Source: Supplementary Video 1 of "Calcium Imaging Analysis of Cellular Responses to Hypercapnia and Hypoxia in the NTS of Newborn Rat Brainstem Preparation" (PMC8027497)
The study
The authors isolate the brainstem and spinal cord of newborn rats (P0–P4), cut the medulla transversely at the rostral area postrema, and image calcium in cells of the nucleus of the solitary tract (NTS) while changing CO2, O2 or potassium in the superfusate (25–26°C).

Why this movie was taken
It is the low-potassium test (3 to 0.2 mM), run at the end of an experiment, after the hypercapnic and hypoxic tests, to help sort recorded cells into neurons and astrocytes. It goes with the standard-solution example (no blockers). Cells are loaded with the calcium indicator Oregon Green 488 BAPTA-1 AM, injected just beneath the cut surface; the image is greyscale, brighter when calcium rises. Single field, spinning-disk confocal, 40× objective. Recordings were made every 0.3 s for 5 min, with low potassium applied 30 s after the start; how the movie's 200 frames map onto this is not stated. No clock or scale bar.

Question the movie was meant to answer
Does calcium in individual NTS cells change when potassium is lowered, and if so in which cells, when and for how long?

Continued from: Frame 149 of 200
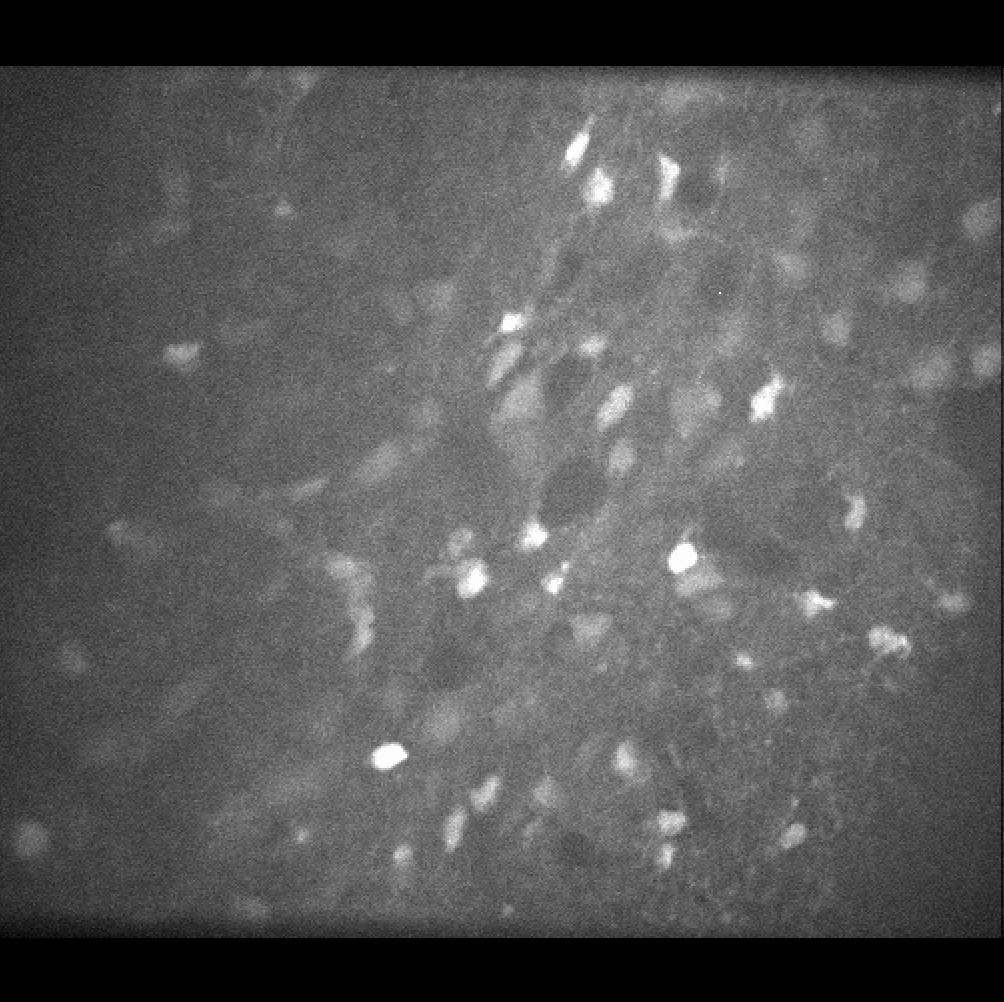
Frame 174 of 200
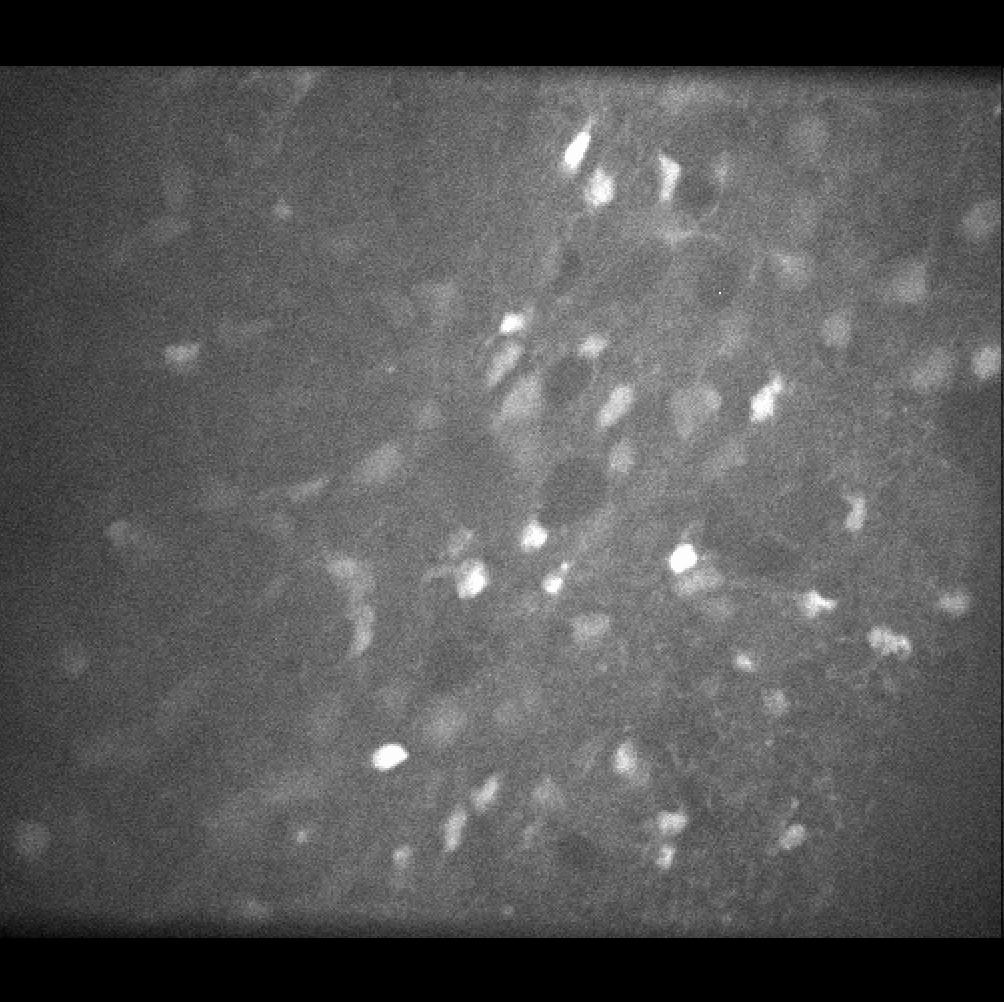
Several NTS responders complete or continue their recovery while one late cell joins. If the movie spans the recording, this interval lasts about 38 s and ends nearly four minutes after the switch. The rounded soma at the sparse edge and the small first responder in that region return almost to their starting level, the repeating isolated cell there declines, and the small cell near the lower edge falls from its second rise. Potassium is presumably still low, so these cells can clear their calcium without its return. The curved-process cell, the beaded-process soma and the rounded soma below the upper elongated cell remain high.

A small rounded soma at the edge of the field, beyond the bright branched cell, is no brighter than before through frame 173 but clearly brighter at frame 174, while the faint soma beside it barely changes. That favours a real rise, yet it rests on one frame and must persist to count. The large pale somata show no abrupt rise.

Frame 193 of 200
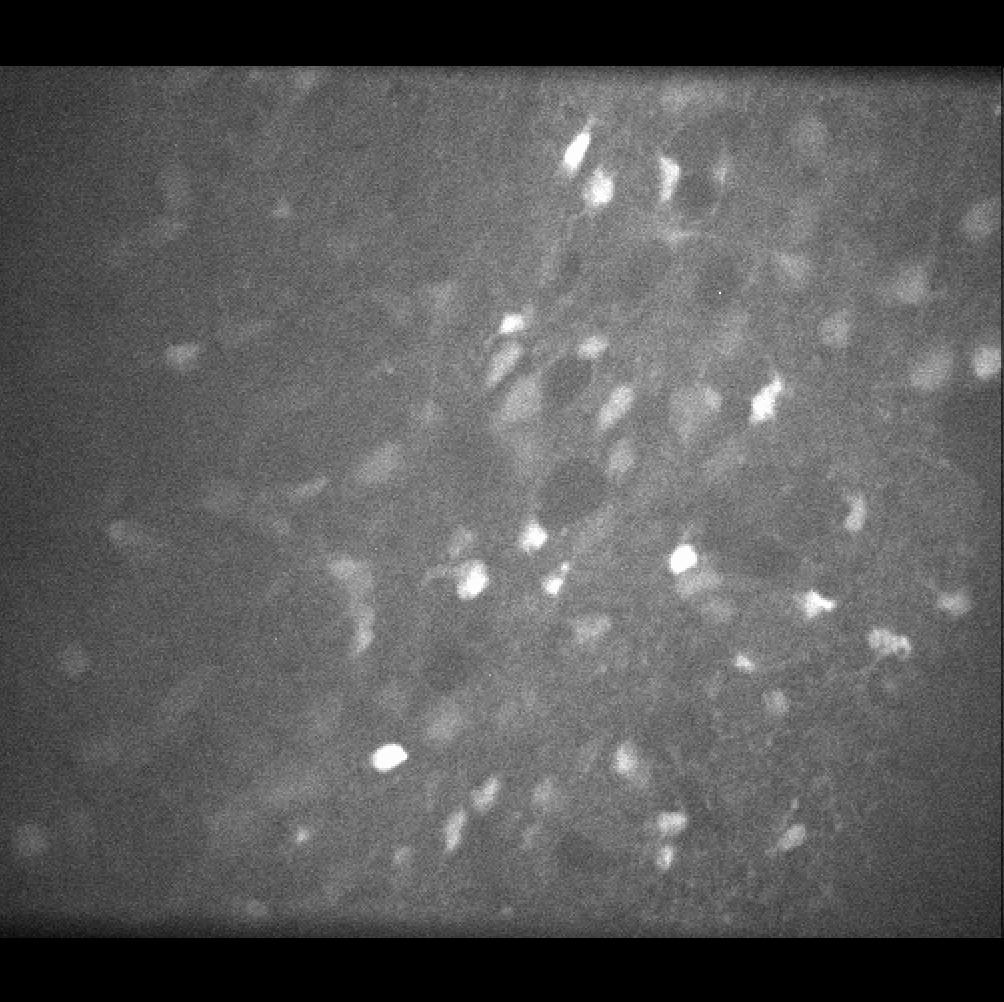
The late cell at the field edge now counts as an NTS responder: it stays bright from frame 174 through 193, about 29 s if the movie spans the recording, while the faint soma beside it changes only slowly. An onset nearly four minutes after the switch means that cells without a response earlier could simply have been slow.

Other cells reactivate. The compact soma capping the upper central dark oval flares around frames 183–190, repeating its similar flare near frame 75, while nearby somata stay level, so a pulse of store release is a better guess than focus. The short-processed cell, one of the first responders, also rises again from about frame 183. In contrast, the small cell near the lower edge ends a long, two-peaked rise and falls below its starting level, and the repeating isolated cell in the sparsely labelled region continues to decline.

The curved-process cell and most other sustained responders show no common decline, as expected if potassium is still low. The large pale somata show no abrupt rise, but the late recruit warns against calling every non-responder a neuron.

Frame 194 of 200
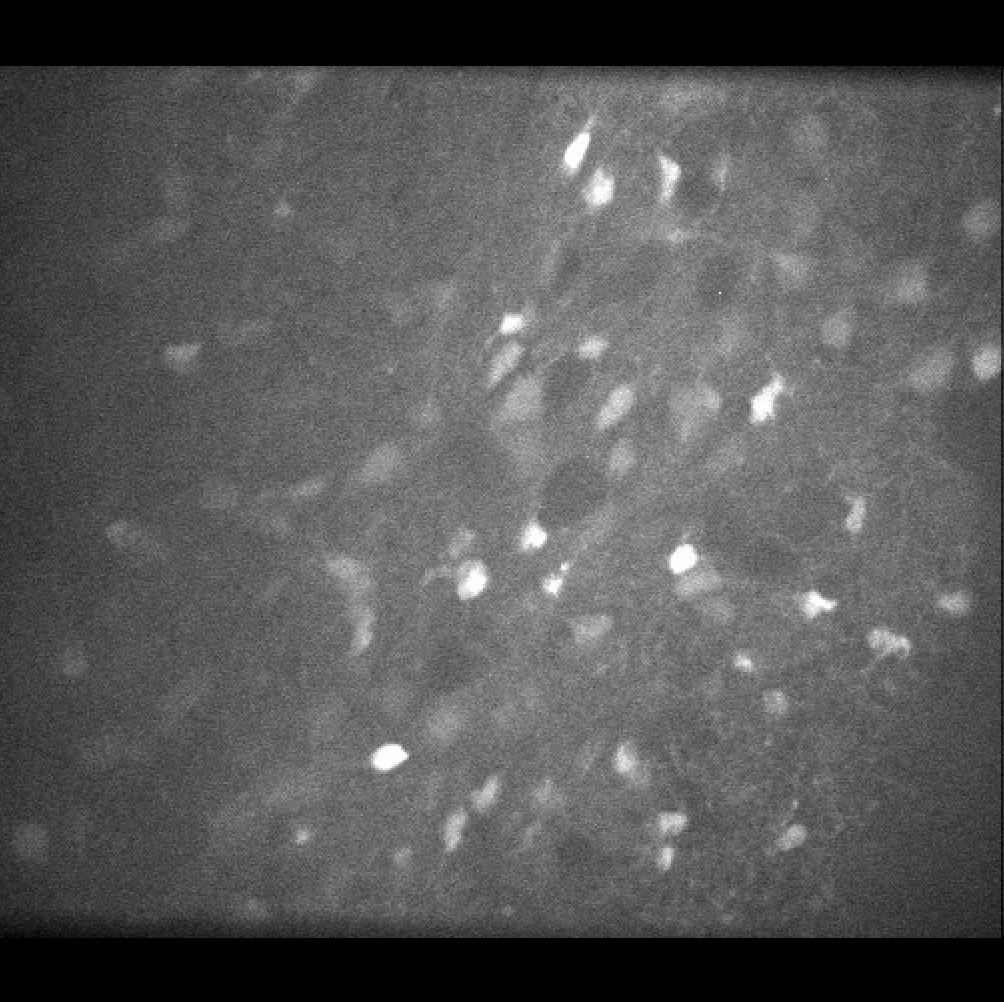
The NTS responders keep their calcium raised, with no new recruitment or recovery in this single step, about 1.5 s if the movie spans the recording. The curved-process cell, the rounded soma below the upper elongated cell and the late recruit at the field edge all hold near their previous level relative to the surrounding tissue, and the large pale somata do not rise. Calcium entry and clearance therefore probably still balance in these cells late in the recording.

The small soma with a beaded process and a few isolated cells look slightly dimmer, but the entire field is about 4% dimmer in this frame, unloaded ovals included. This is a change in overall signal, not several cells clearing calcium together.

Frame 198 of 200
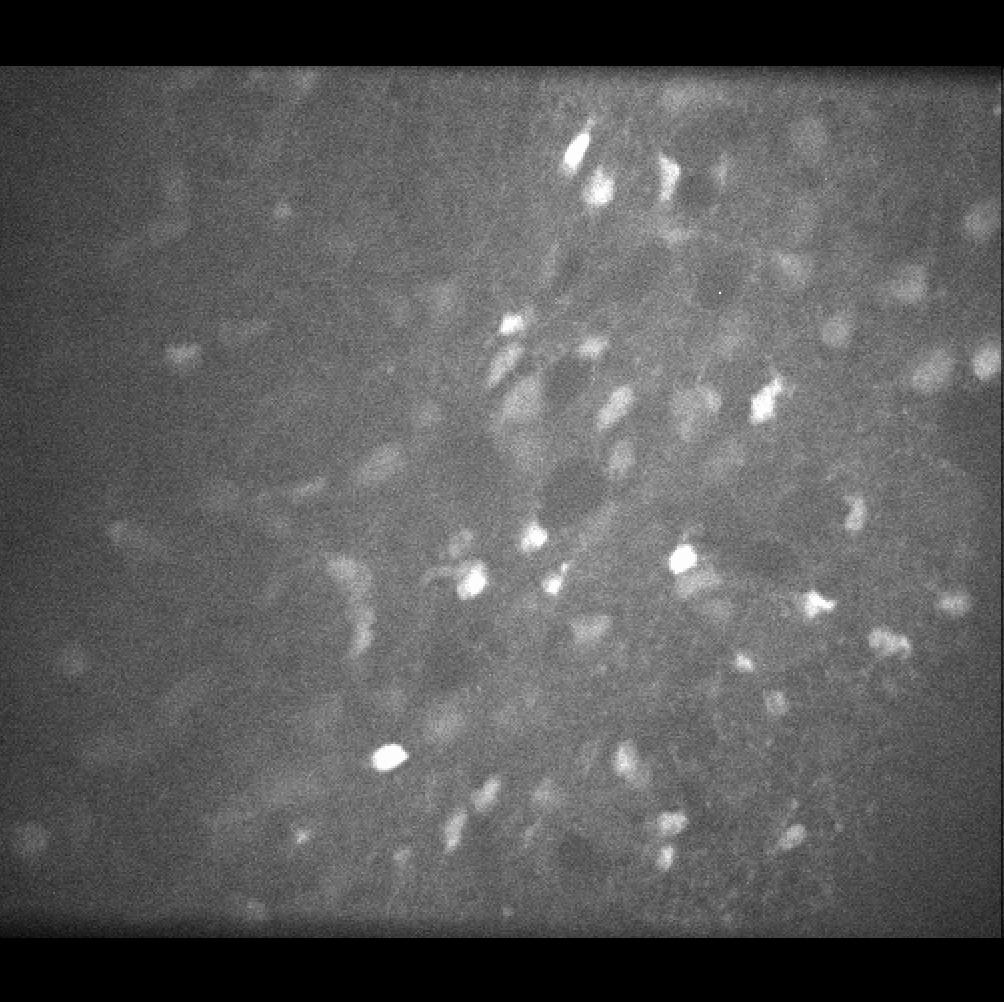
The sustained NTS responders keep their calcium raised almost to the end, with no new recruitment and no recovery shared across cells over about 6 s, if the movie spans the recording. The curved-process cell, the rounded soma below the upper elongated cell, the beaded-process soma and the late recruit at the field edge all hold close to their level, so entry and clearance probably still nearly balance. The isolated repeating cell in the sparsely labelled region goes on declining and is now near its starting level.

Recovery has therefore been cell by cell, under what is presumably still low potassium, with no common fall that would mark a return to normal solution. The movie cannot show whether the sustained rises reverse when potassium is restored. The large pale soma keeps its level while the whole field flickers by a few percent. Sustained responses in compact somata remain consistent with astrocytes, but do not prove that identity.

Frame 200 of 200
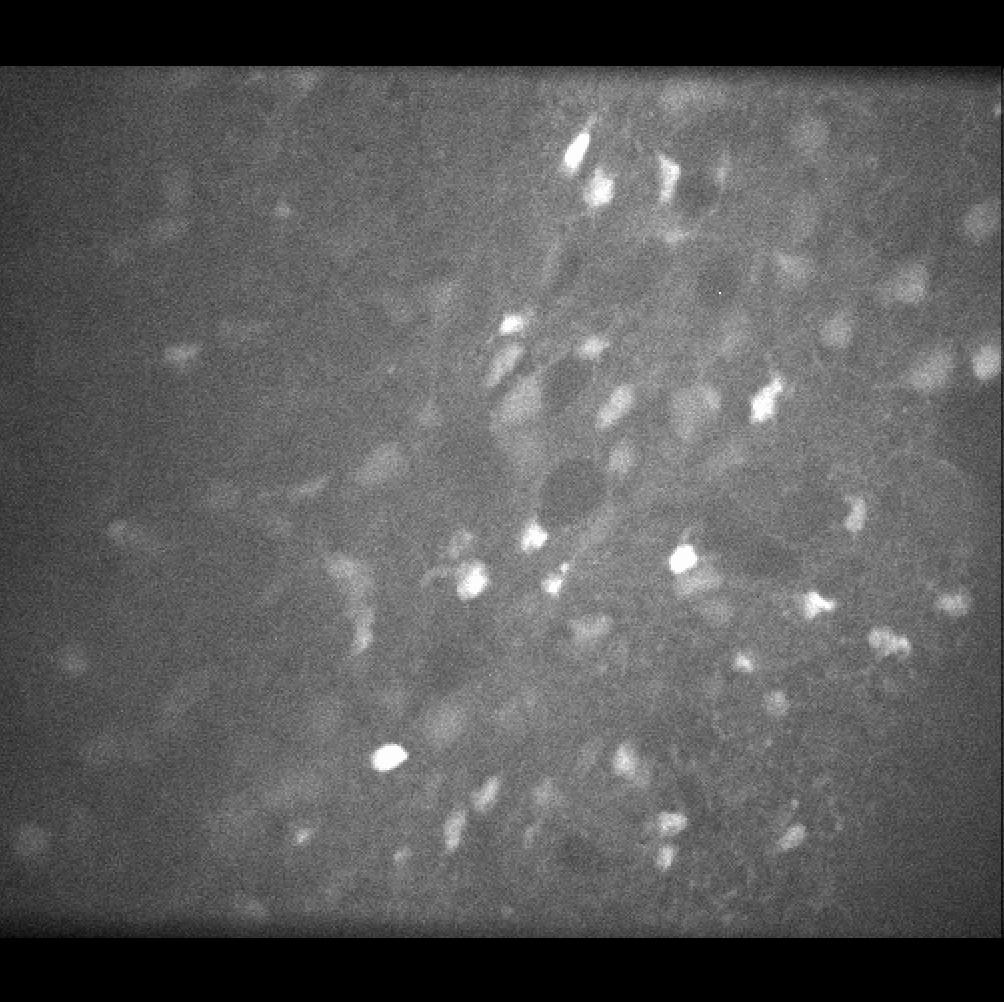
Many NTS responders end the movie with their calcium still raised, and no cell clearly joins or recovers over these last two steps, about 3 s if the movie spans the recording. The curved-process cell, the rounded soma below the upper elongated cell and the late recruit at the field edge stay well above their starting level.

Over the whole movie, calcium rose in a scattered subset of mostly compact cells, each on its own schedule. In some the rise lasted to the end, sometimes in two steps. In others it was brief, repeated, or decayed over a minute or more to the starting level, while many compact somata slowly lost signal and most larger ones showed no abrupt rise. Sustained rises suit low-potassium entry into astrocytes, perhaps through a Kir4.1-linked route, and the repeats suggest store release or spontaneous activity as well. The movie cannot separate these from sodium–calcium exchange after pump slowing. Some cells recovered without any visible washout, but whether restoring potassium reverses the sustained rises, and which cells are astrocytes, remain open.

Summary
NTS astrocytes are expected to hyperpolarise in low potassium. In olfactory bulb slices, removing potassium brings calcium into astrocytes but not neurons (PMC6971274), and such influx has been linked to Kir4.1. If the 200 frames span 5 min (about 1.5 s each), potassium fell near frame 20. At least four cells changed before then: a touching pair, a branched cell and a faint edge soma, so some activity was spontaneous. From frames 44–52 (about 35–50 s after the switch), scattered, mostly compact cells raised their calcium one by one, with further first onsets near frames 60, 64–71, 89, 98 and 174. Some rises lasted 8–20 s. Others held to frame 200, and two somata rose in two steps (near 68 and 109, and gradually before frame 90 then abruptly at 144). Several cells repeated: the sparse-region cells near 46 and 90, and 60 and 96, and the soma capping the upper dark oval near 75 and 187. Some longer rises decayed to the starting level. Of 124 bright profiles followed, about 25 stood clearly above their starting level at any time after frame 60, while those clearly below it grew from 16 to 37. Most larger pale somata showed no abrupt rise. The field flickers by a few percent and drifts slowly from about frame 40, which limits judgement of gradual changes, and the brightest responders reach the display ceiling.

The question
Partly. Calcium does rise in a scattered subset of NTS cells, mostly compact: frame 1 against 88 shows the early responders, 142 against 149 the beaded soma's second step and 200 the last recruit. First onsets range from about 35 s to nearly four minutes after the presumed switch, and durations from about 8 s to more than three minutes, but only if the movie spans the recording. The cluster of onsets after frame 44 favours a low-potassium effect, yet the pre-switch activity, short baseline, repeated rises and absence of a visible washout or control leave spontaneous activity possible. The movie cannot establish which responders are astrocytes, because no marker identifies them.

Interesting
1. Brief, repeating, two-step and sustained rises coexist under the same solution. They could reflect different mixes of calcium entry, store release and clearance, or distinct cell types. I am confident all occur, but not of the cause. Barium (Kir block), sodium–calcium exchange inhibitors, calcium-free solution and store depletion could separate these routes.

2. Recruitment continues for minutes without a visible front, while other compact somata fade steadily from about frame 40. Individual thresholds, sodium loading or uneven washout could explain the staggering. The fading could be hyperpolarised neurons admitting less calcium, but bleaching or drift in depth is as likely. Potassium electrodes, sodium imaging, gap-junction block, a calcium-insensitive reference dye and time-matched recordings in constant potassium would help.

3. A strong, sustained responder sits against the lower margin of the large unloaded oval (faint at frame 1, bright from about frame 57 to 200). It might be a satellite or perivascular astrocyte, whose calcium could affect a neighbouring neuron or vessel. The position is clear in this plane, but contact and identity are guesses. An astrocyte reporter, a vessel label, and post-hoc GFAP, S100β and NeuN staining would test it. Sulforhodamine 101 is reported to fail in brainstem astrocytes (PMC6971274).

